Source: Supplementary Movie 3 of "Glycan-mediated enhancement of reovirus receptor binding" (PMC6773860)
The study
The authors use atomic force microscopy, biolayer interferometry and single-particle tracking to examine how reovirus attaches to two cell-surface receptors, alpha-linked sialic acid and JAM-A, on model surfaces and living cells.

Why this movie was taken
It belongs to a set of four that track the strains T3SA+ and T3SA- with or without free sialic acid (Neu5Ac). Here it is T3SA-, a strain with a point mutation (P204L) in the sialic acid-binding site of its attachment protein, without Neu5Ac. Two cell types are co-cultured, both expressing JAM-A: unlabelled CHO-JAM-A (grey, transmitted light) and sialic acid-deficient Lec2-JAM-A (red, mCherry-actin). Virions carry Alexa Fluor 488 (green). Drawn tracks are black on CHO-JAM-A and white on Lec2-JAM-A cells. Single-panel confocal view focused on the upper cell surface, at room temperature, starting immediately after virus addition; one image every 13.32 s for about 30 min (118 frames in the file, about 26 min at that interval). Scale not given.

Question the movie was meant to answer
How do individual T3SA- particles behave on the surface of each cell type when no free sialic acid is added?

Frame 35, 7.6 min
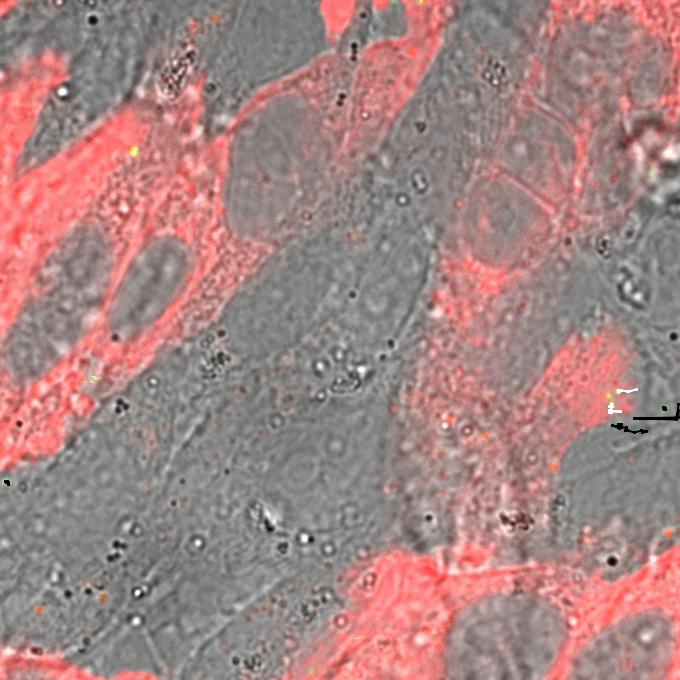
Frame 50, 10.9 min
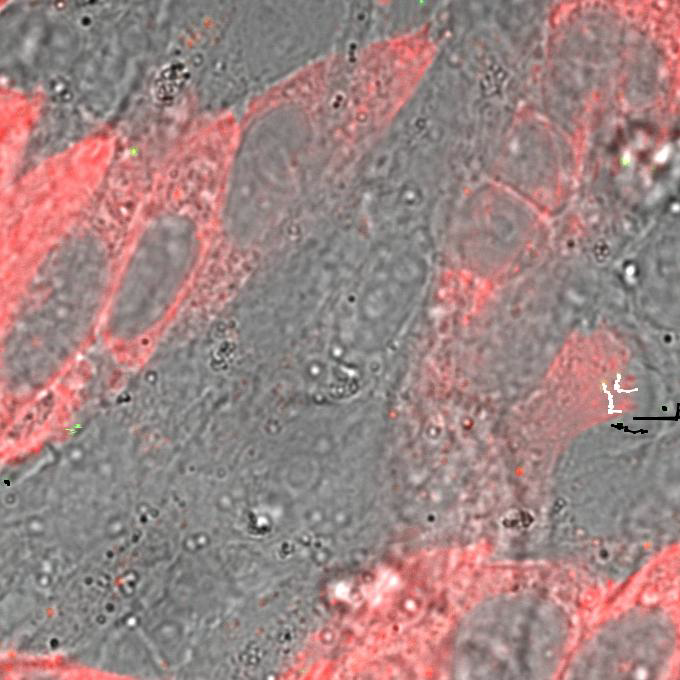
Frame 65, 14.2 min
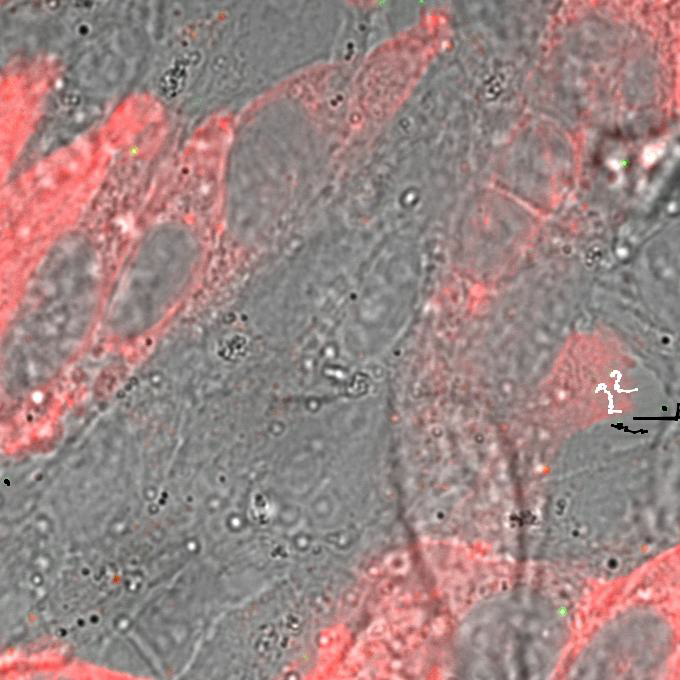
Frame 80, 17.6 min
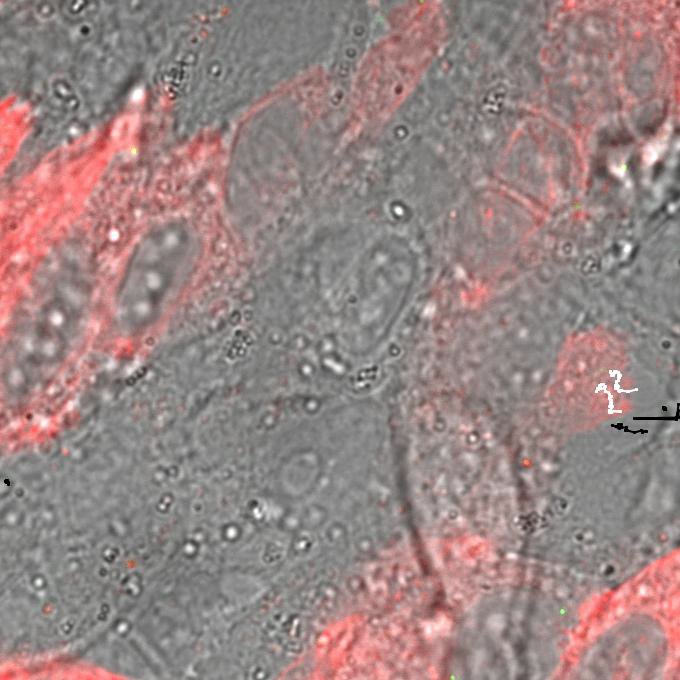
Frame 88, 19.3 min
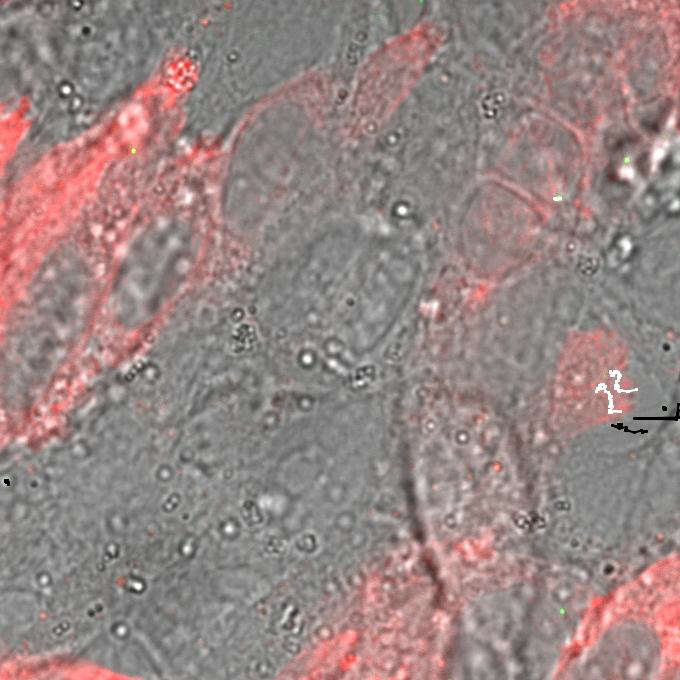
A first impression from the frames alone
One T3SA- virion stays fixed for about 21 min while the neighbouring actin margin sweeps past it several times. Seen: the spot is compact from about 4.7 min and keeps its place to 26.0 min. Meanwhile the dense actin margin retracts (by 10.9 min), advances as a lobe (13-14 min), narrows (17.6 min), protrudes to the granules (18.4 min) and withdraws again. The spot's neighbourhood therefore alternates between actin-rich and actin-poor. Established: JAM-A is coupled to scaffolds and joins homophilic contacts, so a receptor-held virion could be fixed by a contact or by a stable cell. Inference: the anchor is mechanically independent of the moving edge, such as a neighbouring thin cell, a cell contact or matrix. No obvious uptake-like transport is seen, although one plane cannot show vertical movement. If many apparently bound, immobile virions are held this way, immobility is a poor proxy for receptor affinity.

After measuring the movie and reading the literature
A virus stays put while cell edges move
One virus particle stayed within a fraction of a micrometre for about 21 minutes while the actin-rich edge of a living cell passed across its position three times, so that moving edge was not carrying it; what did hold it is unknown.

First, the limits. This is one particle at one moving margin (1 of 1). No movie has depth, a matrix or membrane label, or a cell-free control, so the anchor cannot be identified. The only indirect test, whether fixed particles on different cells drift together, was uninformative: the shared trend disappears after detrending and in Movie 2 is also found with mobile particles.

What is seen is clear. Nothing green is at the border of the two mCherry-actin cells until frame 20, when a particle appears as streaks, still moving during the scan. From frame 22 it is compact in 97 of 97 frames. Its position varies by 0.26-0.29 px SD and never departs more than 1.4 px from its start. At an estimated 0.106 um per pixel that is about 30 nm, mostly localisation error. Mobile particles in the same movie go about ten times faster.

Meanwhile the dense-actin boundary moves from 14 px beyond the particle to 20 px short of it. I found three sustained passes: the particle is exposed on arrival, covered in frames 26-38, exposed in 40-80 and covered again in 82-111. More crossings appear with looser thresholds, but they are jitter or a brief partial lobe at 13-14 min; the final withdrawal reaches only the edge. Spot steps do not significantly follow boundary steps (r -0.07 and 0.20, the latter p 0.051), so a weak sub-pixel coupling in y is not excluded. The margin does not carry the particle.

The cause is inferred. Glass, matrix or a fixed adhesion is slightly favoured: the dish is glass-bottomed and bundles are in focus there. The stated upper-surface focus speaks against it, and the red drop before capture is partly field-wide. The neighbour's membrane or a cell contact is nearly as likely; a stalled endocytic site is possible.

Fixed particles occur in 3 of 3 other movies, but an edge passing one was found in only 1 of 3, once.

The paper does not report this particle; Supplementary Fig 9 is cropped elsewhere. It does show tiny tracks, so immobile particles are not simply left out. That immobility is a poor proxy for affinity is not shown by one particle, and the paper also relies on strain and Neu5Ac comparisons, force spectroscopy and interferometry.

Stationary virions beside actin-coupled ones are known (PMC2777510), and HPV-16 tracking already discarded glass-like particles (PMC2518865). What remains is a long, vivid reovirus example: a caution for tracking, not a new mechanism.

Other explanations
1. Held on the upper or lateral membrane of the granular neighbour or at a cell-cell contact, with the dense margin sliding over or under: about 35%. For: shared border, both cells express JAM-A, stated upper-surface focus. Against: neighbour texture is not still and its late withdrawal does not shift the spot; membrane unlabelled, untested.
2. Stationary clathrin structure, or internalised and not transported: about 12%. For: brief motion then stop. Against: pre-chilling and room temperature meant to prevent internalisation; no departure in 21 min; no marker, untested.
3. On the dense cell through a receptor uncoupled from actin flow: about 7%. For: stationary virions beside actin-coupled ones are published. Against: the dense border withdraws past the spot by up to 20 px, although thin actin-poor membrane could remain.
4. Artefact (hot pixel, drawn mark, repeated frames): under 1%. Against: absent before frame 20, arrival streak, fading, surroundings change.
5. Labelled debris or small aggregate instead of one virion: not excluded; clipped green prevents a brightness test. It would not change the geometry but would remove the virological meaning.

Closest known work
Nearest: PMC2777510 (opened, passages), review of virus movements: confinement is a general mode; its Fig 2 legend describes one virion stationary for up to 100 s on a filopodium while another drifts on it, not coupled to actin flow. Same: stationary virion decoupled from moving actin. Left as new: reovirus T3SA-, about 21 min, a broad margin passing three times; one particle.
PMC2518865 (opened, passages): HPV-16; most cell-body particles immobile or slowly drifting; some drift under the cell; glass-adsorbed particles measured and particles of comparable mobility discarded; pauses attributed to obstacles or matrix. Already makes the tracking caution.
PMC8041799 (opened, passages): reovirus binds beta1 integrin and recruits clathrin; possible anchor, no such observation in passages read.
PMC6256031 (opened, passages): aquareovirus entry and intracellular transport; different geometry.
PMC9412521 (abstract only): HSV-1 confined and free diffusion set by glycosaminoglycans.
PMC6773860 (opened): source.

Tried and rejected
Earlier count of three coverings and two uncoverings: reduced to two sustained coverings, an initial 3-frame exposure and one long exposure, after threshold checks. Two-class Otsu margin merged the two cells. TV-L1 flow amplitudes inflated by contrast change. Tip-position series has outliers from fused components. Shared drift of fixed particles as evidence of glass: raw median r_y 0.69 and 0.68, but about 0 after detrending, and in Movie 2 also present for pinned-mobile pairs (r_y 0.54); in the main movie the two fixed particles give unsmoothed r 0.26/-0.07 and smoothed 0.70/-0.53, i.e. inconsistent. Spot brightness as depth cue: rho 0.24 with cover, in a clipped channel. Global phase-correlation drift dominated by cell motion. 'Authors omit immobile particles': rejected.

